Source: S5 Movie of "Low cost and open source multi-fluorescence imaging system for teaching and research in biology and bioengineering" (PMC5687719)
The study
The authors build an inexpensive imaging device from a Raspberry Pi colour camera, blue 470 nm LEDs and acrylic filters, with genetic parts and Python code, and test it on bacteria expressing fluorescent proteins.

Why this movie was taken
It is one of three separate time lapses, each of a single E. coli Top10 strain carrying one fluorescent protein; here sfGFP, apparently from a constitutive promoter (J23101). Diluted liquid culture was plated on LB agar and imaged from above through a fixed amber emission filter. The single panel shows raw camera colour; sfGFP is the only fluorescent label. The images are meant to supply each colony's size and its signal in the camera's red and green channels. The printed clock runs from 8.0 h to 74.5 h over 400 frames, so about 10 min per frame; what zero refers to is not stated. Scale bar 1 cm.

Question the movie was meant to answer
How do colony size, brightness and colour in the camera channels behave over time in a strain carrying only sfGFP, and how do they compare between colonies?

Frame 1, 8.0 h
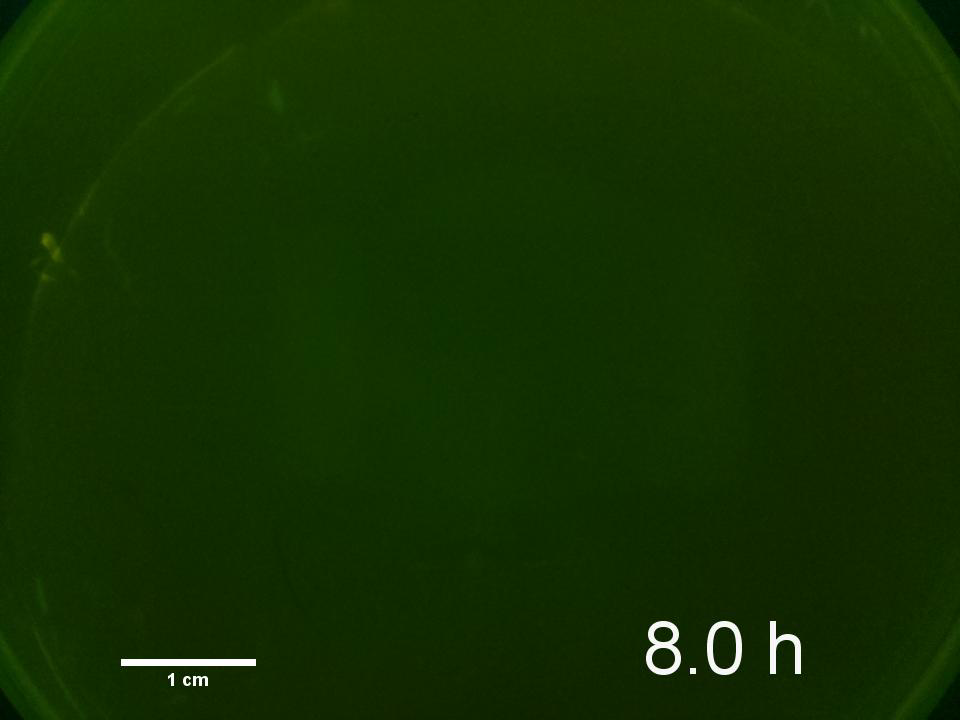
Each E. coli Top10 cell spread on this LB agar can found a clonal colony, and every descendant should make sfGFP, apparently from the constitutive promoter J23101. Without a regulatory switch, a colony's signal depends on how many cells it holds and how much mature sfGFP each contains. sfGFP folds quickly, needs oxygen to form its chromophore and is generally stable, so dilution by growth is its main loss. In colonies generally, cells first divide nearly exponentially, then growth concentrates at the rim as nutrients and oxygen run short inside, and finally slows. The movie tests how size and brightness follow that course and differ between colonies. With one fluorophore, the camera's red and green channels should both report sfGFP, its emission tail reaching red, so their ratio should stay nearly fixed once background is removed.

At 8.0 h no colony is detectable: the agar shows only a weak, uneven glow, probably medium autofluorescence and leaked excitation light, and the close-up is featureless. The brighter marks near the dish edge are not colony-like. The founders are probably present as single cells or microcolonies with too little total sfGFP to exceed background; the frame cannot tell whether they are lagging or already dividing.

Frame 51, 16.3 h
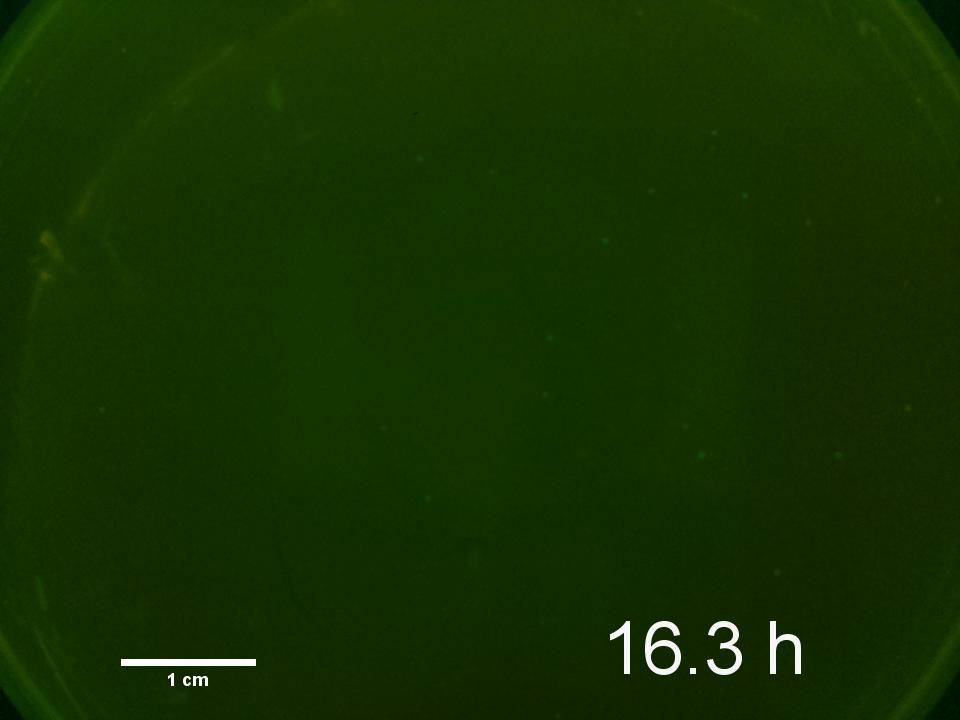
The founders' descendants are multiplying exponentially, and their colonies now hold enough mature sfGFP to exceed the agar background. The first rise above the agar at about 12–13 h, and by 16.3 h at least 25 do, though the faintest are hard to see singly. They strengthen in place while the surrounding agar stays about equally dim, as expected of clones growing from fixed founders.

The rise is gradual: averaged over about 20 colonies, sfGFP signal doubles roughly every 1.6 h from about 11.5 to 16.5 h. Division and sfGFP synthesis were therefore probably under way well before any colony could be seen. That pace is slow for E. coli on rich medium, probably because the plate is cool, although camera processing could distort the estimate. Colonies differ in brightness and cross background at different times over about 4 h, probably through unequal founder lag, which exponential growth carries forward as a difference in cell number. Most lie several millimetres or more from their neighbours, so competition is a less likely cause this early. Their apparent widths, about 0.4 mm, are set largely by blur, and background contaminates any red-to-green ratio.

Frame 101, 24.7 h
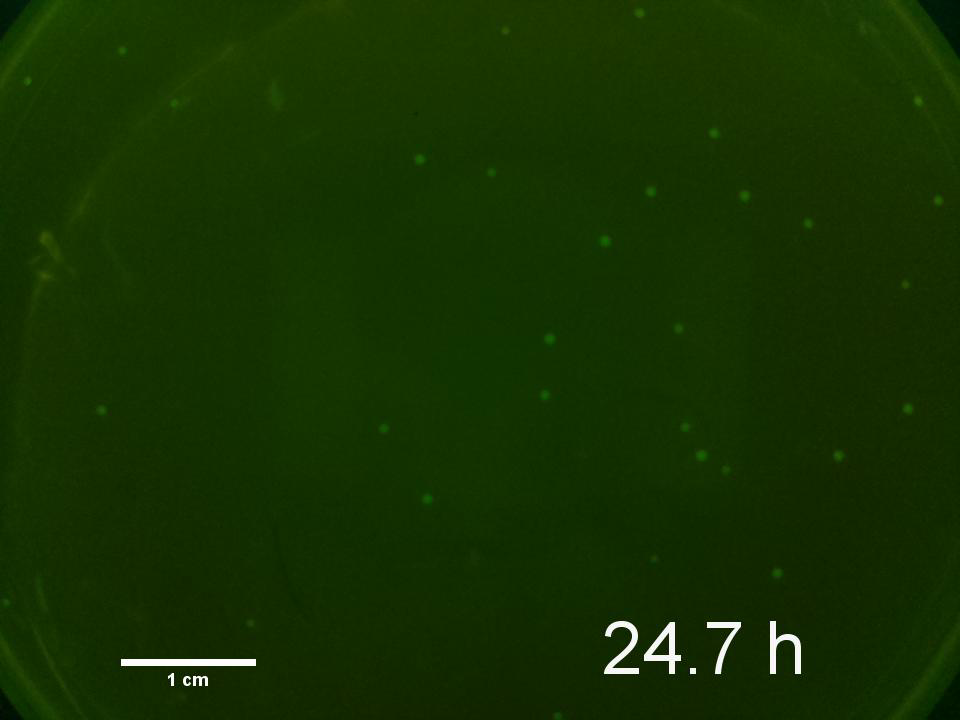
The colonies have left exponential growth and are widening and accumulating sfGFP steadily. Since about 17 h the signal at colony centres has climbed almost linearly, and each colony's total signal has risen only about sevenfold in 8 h, a doubling about every 3 h against 1.6 h before. Width at half-height grows from about 0.45 mm, close to the blur limit, to 0.67 mm. Division is therefore probably no longer free in every cell and is becoming confined to cells near the rim and agar, while brighter centres suggest thicker cell layers or more sfGFP per cell; blur at this size limits that reading.

About 30 colonies are now visible. Late arrivals stay behind: the dimmest of a close trio, first above background near 16 h, has about 60% of the typical central signal at 24.7 h. Its neighbours, about 2 mm away, could be competing with it, but an isolated colony that emerged near 17.7 h is dimmer still, favouring delayed founder growth. The red-to-green ratio still varies widely between colonies, and the red signal is too weak for that to be meaningful.

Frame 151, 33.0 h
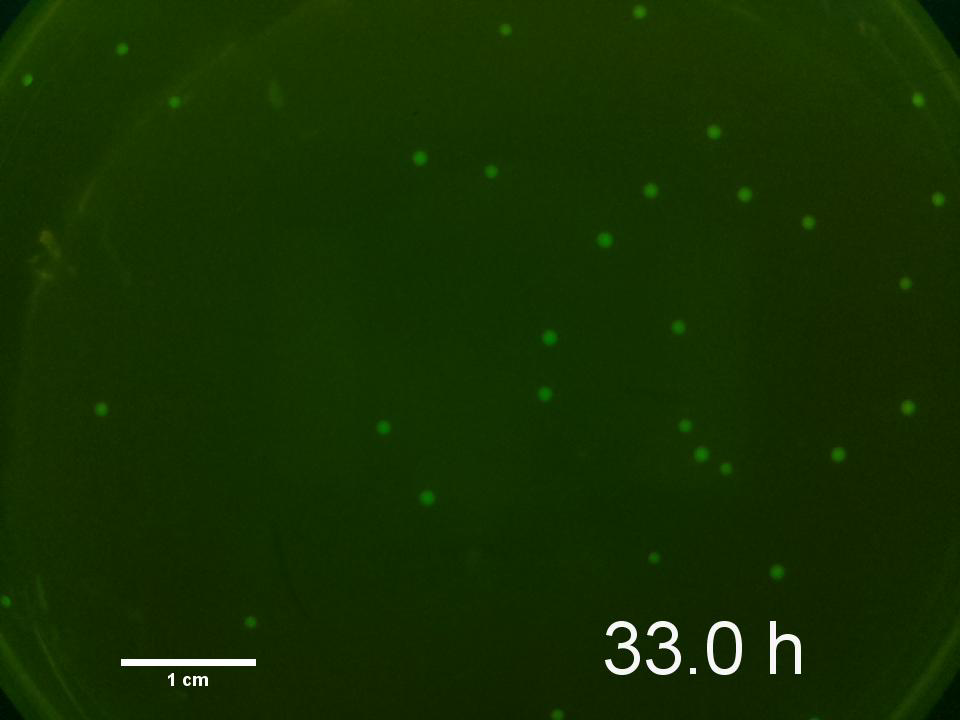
The colonies are still expanding and gaining sfGFP, and their rims have begun to advance a little faster. Width at half-height reaches about 0.9 mm, adding roughly 0.23 mm in 8 h, but the advance is slowest near 27–28 h, at about 11–12 µm/h, and quickens to about 16 µm/h after 31 h; blur exaggerates part of this change. A nearly constant advance means growth at the rim comes from a zone of fixed width. In other E. coli colonies on hard agar, that zone is a thin rim layer of flat-lying cells whose width is set by mechanics rather than by nutrient supply [PMC6411370; PMC12106844]; the same may hold here. The colonies also brighten, probably as cell layers thicken and stable sfGFP builds up in interior cells; the images cannot separate these.

No clear new colony appears, so nearly all viable founders in view had probably started growing by 24.7 h. The late trio member and the isolated latecomer both widen and brighten, the latter to about 0.7 mm, so they lag in size yet grow about as fast. The trio member's continued growth argues against strong inhibition by its neighbours.

Colonies near the plate's centre now have less red-channel signal than those toward its edges, even after local background is removed. Identical strains should not differ this way by position, so optics or camera processing is likelier than different sfGFP.

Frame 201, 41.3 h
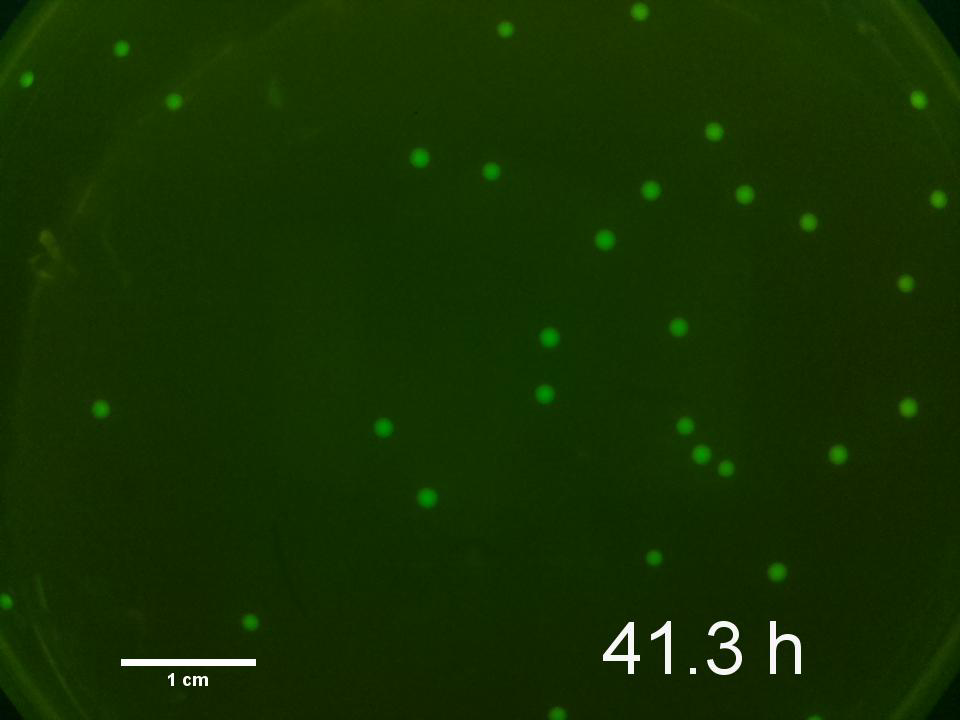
The colonies expand steadily for most of this interval, and each patch of colony holds visibly more sfGFP. Width at half-height reaches about 1.1–1.25 mm, adding roughly 0.28 mm in 8 h. The rim advances at about 16–17 µm/h until about 39–40 h and then begins to slow, as does the gain in central brightness. Until then, rim cells evidently have enough nutrients. The colonies brighten progressively against nearly unchanged agar, so a change in camera exposure is unlikely. Widening alone should not brighten the colony interior, so cell layers are probably thickening, or slowly dividing cells are still making sfGFP faster than growth dilutes it. The images cannot separate these, and blur contributes less as colonies get larger.

The late trio member and the isolated latecomer both widen to a little over 1.0 mm, keeping pace with older colonies. This supports delayed starts rather than poor growth, with no strong competition yet.

In central colonies the red channel now falls below that of the bare agar beside them. Added sfGFP emission cannot do that, so the camera's colour processing probably subtracts some of the strong green signal from red.

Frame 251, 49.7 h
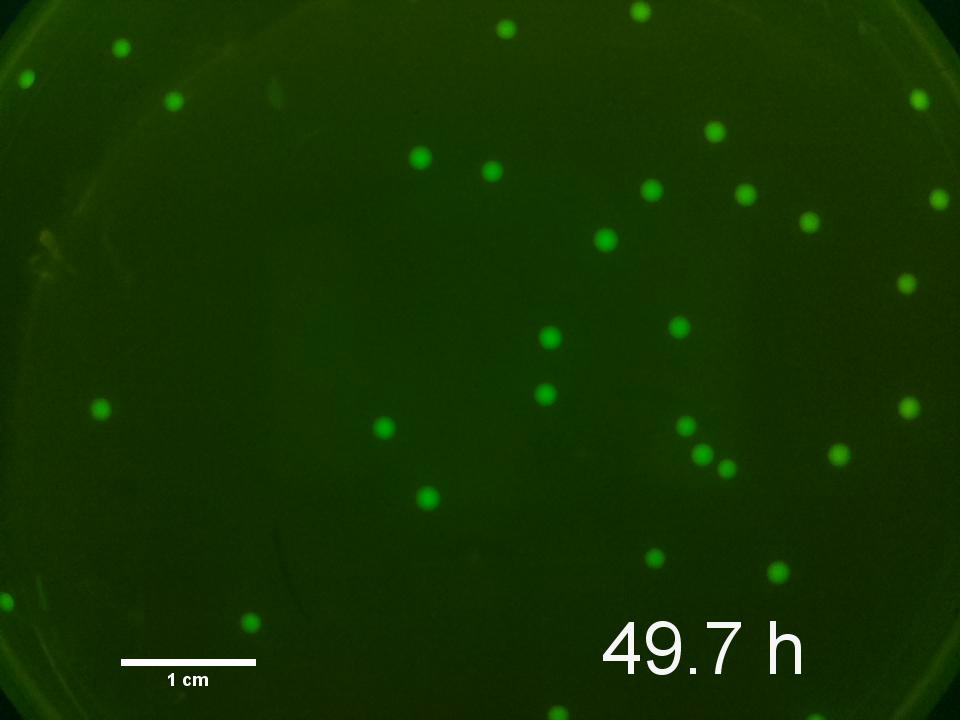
The colonies keep growing, but their rims now advance at only about half the earlier speed, and sfGFP accumulates more slowly too. Width at half-height reaches about 1.3–1.4 mm, a gain of only about 0.15 mm in 8 h. From about 44 h the rims advance at about 9 µm/h against 16 µm/h before 40 h, and the rate of central brightening falls by nearly half. Every measured colony slows within the same few hours, whether isolated or clustered, early or late. Local crowding, or each colony exhausting its own agar, should not time all of them so closely, so a condition shared by the whole plate is likelier, such as a drop in temperature; general depletion or drying of the agar is also possible. The remaining brightening means cell layers are still thickening or synthesis still outpaces dilution, but slower dilution is not visibly raising the rate of sfGFP build-up.

The late trio member and the isolated latecomer reach about 1.2 mm, gaining as much as older colonies. The trio remains separated by visible agar, with no obvious flattening of facing edges. At about 49 h an extremely faint new spot begins to exceed the agar beside the trio. Red-channel background jumps for a single frame at 46.8 h and recovers at once, as it has at several earlier times, so this is camera flicker rather than a change in the plate.

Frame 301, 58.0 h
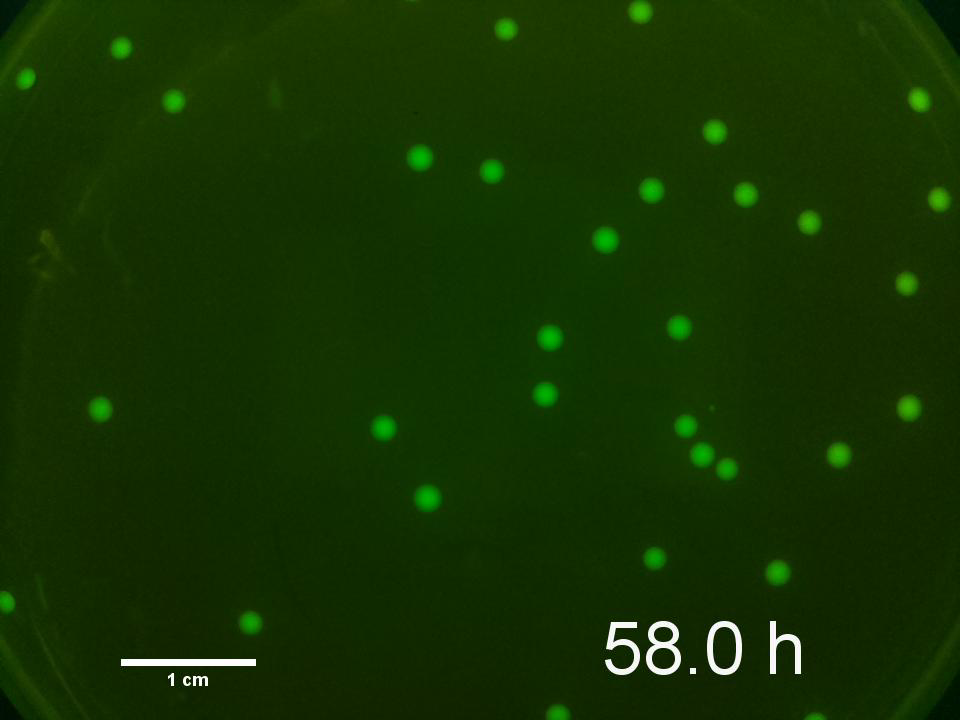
The colonies have picked up speed again while adding more sfGFP. Width at half-height reaches about 1.5 mm, gaining about 0.19 mm in 8 h, with rim advance recovering from about 7–9 µm/h near 49 h to about 13 µm/h by 56–58 h. The recovery is plate-wide and includes the trio and the isolated latecomer. Depletion, waste or drying would not be expected to reverse, so the earlier slowing probably came from a reversible condition affecting the whole plate, most simply temperature. A switch to a second nutrient by cells of similar age is another possibility. Continued brightening fits cell layers thickening or sfGFP accumulating in slowly dividing cells.

The trio's latest member and the isolated latecomer both reach about 1.4 mm, widening about as much as older colonies, which again favours conditions common across the plate over local crowding. The trio's rims remain separated by narrow strips of agar.

The tiny spot about 2 mm from the trio, barely above the agar at 49 h, becomes plain by about 54 h and has strengthened several-fold in place by 58 h. It may be a very late colony, from a long-lagging founder or a displaced cell; within stationary-phase E. coli populations, lags of more than 15 h have been reported [PMC8858994]. Contamination or debris remains possible; sustained widening would support a colony.

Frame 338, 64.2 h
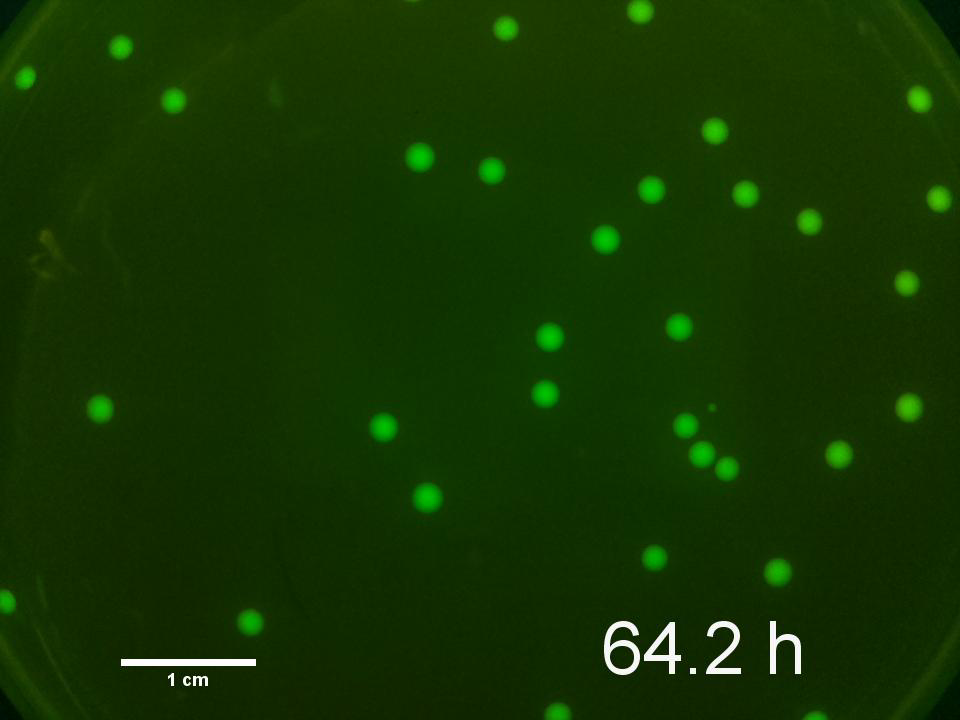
The established colonies are growing at their recovered pace, and the tiny late spot now behaves like a young colony. It stays fixed about 2 mm from the trio while its signal above the agar roughly doubles and its half-height width goes from about 0.5 mm, near the blur limit, to 0.6 mm. Inert debris is therefore unlikely, and its similar fluorescence favours another sfGFP clone over a non-fluorescent contaminant. A long-lagging founder or displaced cell remains possible.

The older colonies gain about 0.17 mm in 6 h, to roughly 1.7 mm, a rim advance of about 14 µm/h, close to their earlier best. After more than two days, rim cells thus still divide readily, and the agar beneath them evidently still supports growth. The late colony widens by only about 0.1 mm in the same time, so it is not matching its elders, though blur hides part of the change in so small a colony.

The trio's members still keep narrow gaps without obvious flattening. Colony centres brighten by about a tenth relative to the agar around them, a little faster than in the previous interval, consistent with renewed sfGFP accumulation or thickening. The central agar also brightens slightly, probably with light scattered from the colonies, but by much less.

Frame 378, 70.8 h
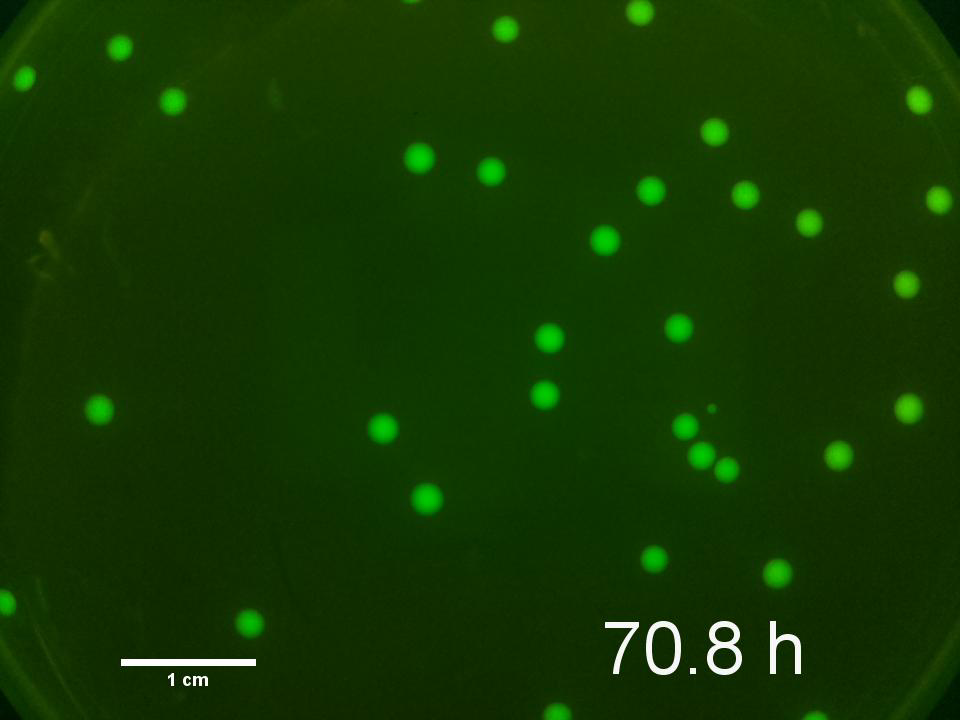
The colonies are slowing a second time, again all across the plate. Their rims gain about 0.13 mm in 6.6 h, to roughly 1.8 mm at half-height, and the advance falls from about 13 µm/h before 66 h to about 7–8 µm/h by 70 h. This slowdown comes about 22 h after the one near 48 h, so a daily change in temperature is a reasonable guess, although true depletion may now add to it. The sfGFP signal still rises by about 5% relative to the surrounding agar, at well under half the previous rate.

The late small colony slows its sfGFP gain at the same time, although it is far younger and smaller, which favours a shared outside cause over colony age. It reaches about 0.66 mm and stays much dimmer, consistent with fewer cell layers. It has taken about 13 h to widen from 0.50 to 0.66 mm, whereas older colonies did so in about 7 h. The agar near the trio is therefore probably partly depleted, dried or loaded with waste, although a weakened founder is possible.

The latest trio member and its neighbour now nearly touch, yet both still look round. All three trio members are widening less than most other colonies, so mild competition for shared agar is becoming plausible.

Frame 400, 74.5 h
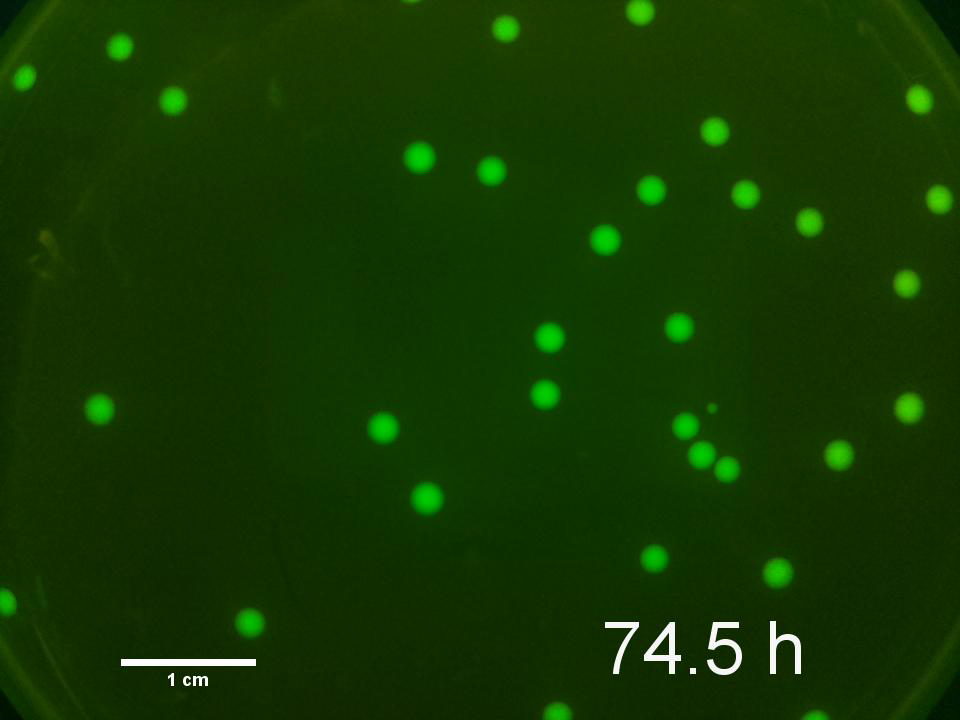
The colonies are still creeping outward: their half-height widths gain about 0.05 mm over 3.7 h, small in any single frame but consistent across the plate. That is an advance of about 8 µm/h, half the fastest pace, so some rim cells are still dividing and growth has not arrested. The signal above local agar rises only about 2%, so net sfGFP gain is now slight; what is present persists, as expected for a stable protein that is little diluted. The small late colony reaches about 0.7 mm and stays dim, consistent with poor local conditions or a weakened founder.

The colonies end at about 1.7–2.05 mm, and most reach nearly the same central brightness. The trio members, at about 1.7–1.8 mm, have gained the least width of the well-resolved colonies since 58 h, about 0.3 mm against 0.36 mm typically. Mild competition between close neighbours is therefore likely despite their round, still separate rims. Some isolated colonies end equally small, so later starts or position on the plate also matter.

Each colony's red-to-green ratio has changed little since about 50 h, but it differs by position: positive toward the dish edges, and negative near the centre, where the red channel sits at zero. One sfGFP strain therefore does not give one raw ratio here.

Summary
Each founder *E. coli* cell on this plate grew into a fixed, clonal colony whose signal reports its load of mature sfGFP. No colony was detectable at 8.0 h. Colonies rose above background mostly between 12.5 and 16.5 h, while their signal doubled about every 1.6 h, and about 30 were visible by 24.7 h. Growth then became roughly linear, probably because division was largely limited to cells near the rim and agar. Typical width at half-height rose from 0.67 mm at 24.7 h to 1.18 mm at 41.3 h, 1.33 mm at 49.7 h, 1.69 mm at 64.2 h and 1.87 mm at 74 h. The advance was not uniform: rims moved at about 16 µm/h at 31–40 h, 9 µm/h at 44–50 h, 14 µm/h at 55–64 h and 8 µm/h after 68 h. All colonies changed pace together, and sfGFP gain largely followed. One tiny colony rose above the agar near 49 h and stayed small and dim.

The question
The movie answers this largely. Size is clear: colonies emerge, widen at a changing but shared pace, and are still creeping outward at 74.5 h. Most end at 1.7–2.05 mm at half-height, with late and clustered colonies generally smaller and one very late exception. Brightness above local agar climbs steeply to about 41 h, then more slowly, and barely after 70 h; most colonies end nearly equal, but the images cannot separate sfGFP per cell from colony thickness. In colour, each colony's background-corrected red-to-green ratio is nearly constant after about 50 h, but it differs between colonies, from about −0.15 near the plate's centre to +0.3 toward the edges. Position explains almost nine tenths of that spread. In central colonies red falls below the bare agar and reaches zero, which sfGFP emission cannot cause, so position-dependent optics and camera colour processing are likely. A single sfGFP ratio therefore cannot be read from these display images; unprocessed sensor data are needed.

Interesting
First, all colonies slowed near 48 h, sped up near 60 h and slowed again near 70 h, whatever their age or spacing. Recovery argues against depletion alone. A daily temperature swing is a guess; a nutrient switch is an alternative. Confidence is high in the shared timing and low in its cause. Logging temperature, or repeating the plate in a constant incubator, would test it.

Second, the colony emerging near 49 h, about 2 mm from the trio, reached only 0.7 mm, and widened about half as fast as older colonies did at the same size. It could come from a long-lagging founder or a displaced cell on partly depleted agar. I am confident it is a growing colony, but unsure of its origin. Restreaking and sequencing it, then regrowing it on fresh and used agar, would test this.

Third, crowding probably slowed the trio slightly: after 58 h its three members widened least of the 25 best-measured colonies, about 0.3 mm against 0.36 mm. The effect is small and rests on one cluster, so confidence is moderate. Plating founders at set spacings would test it.

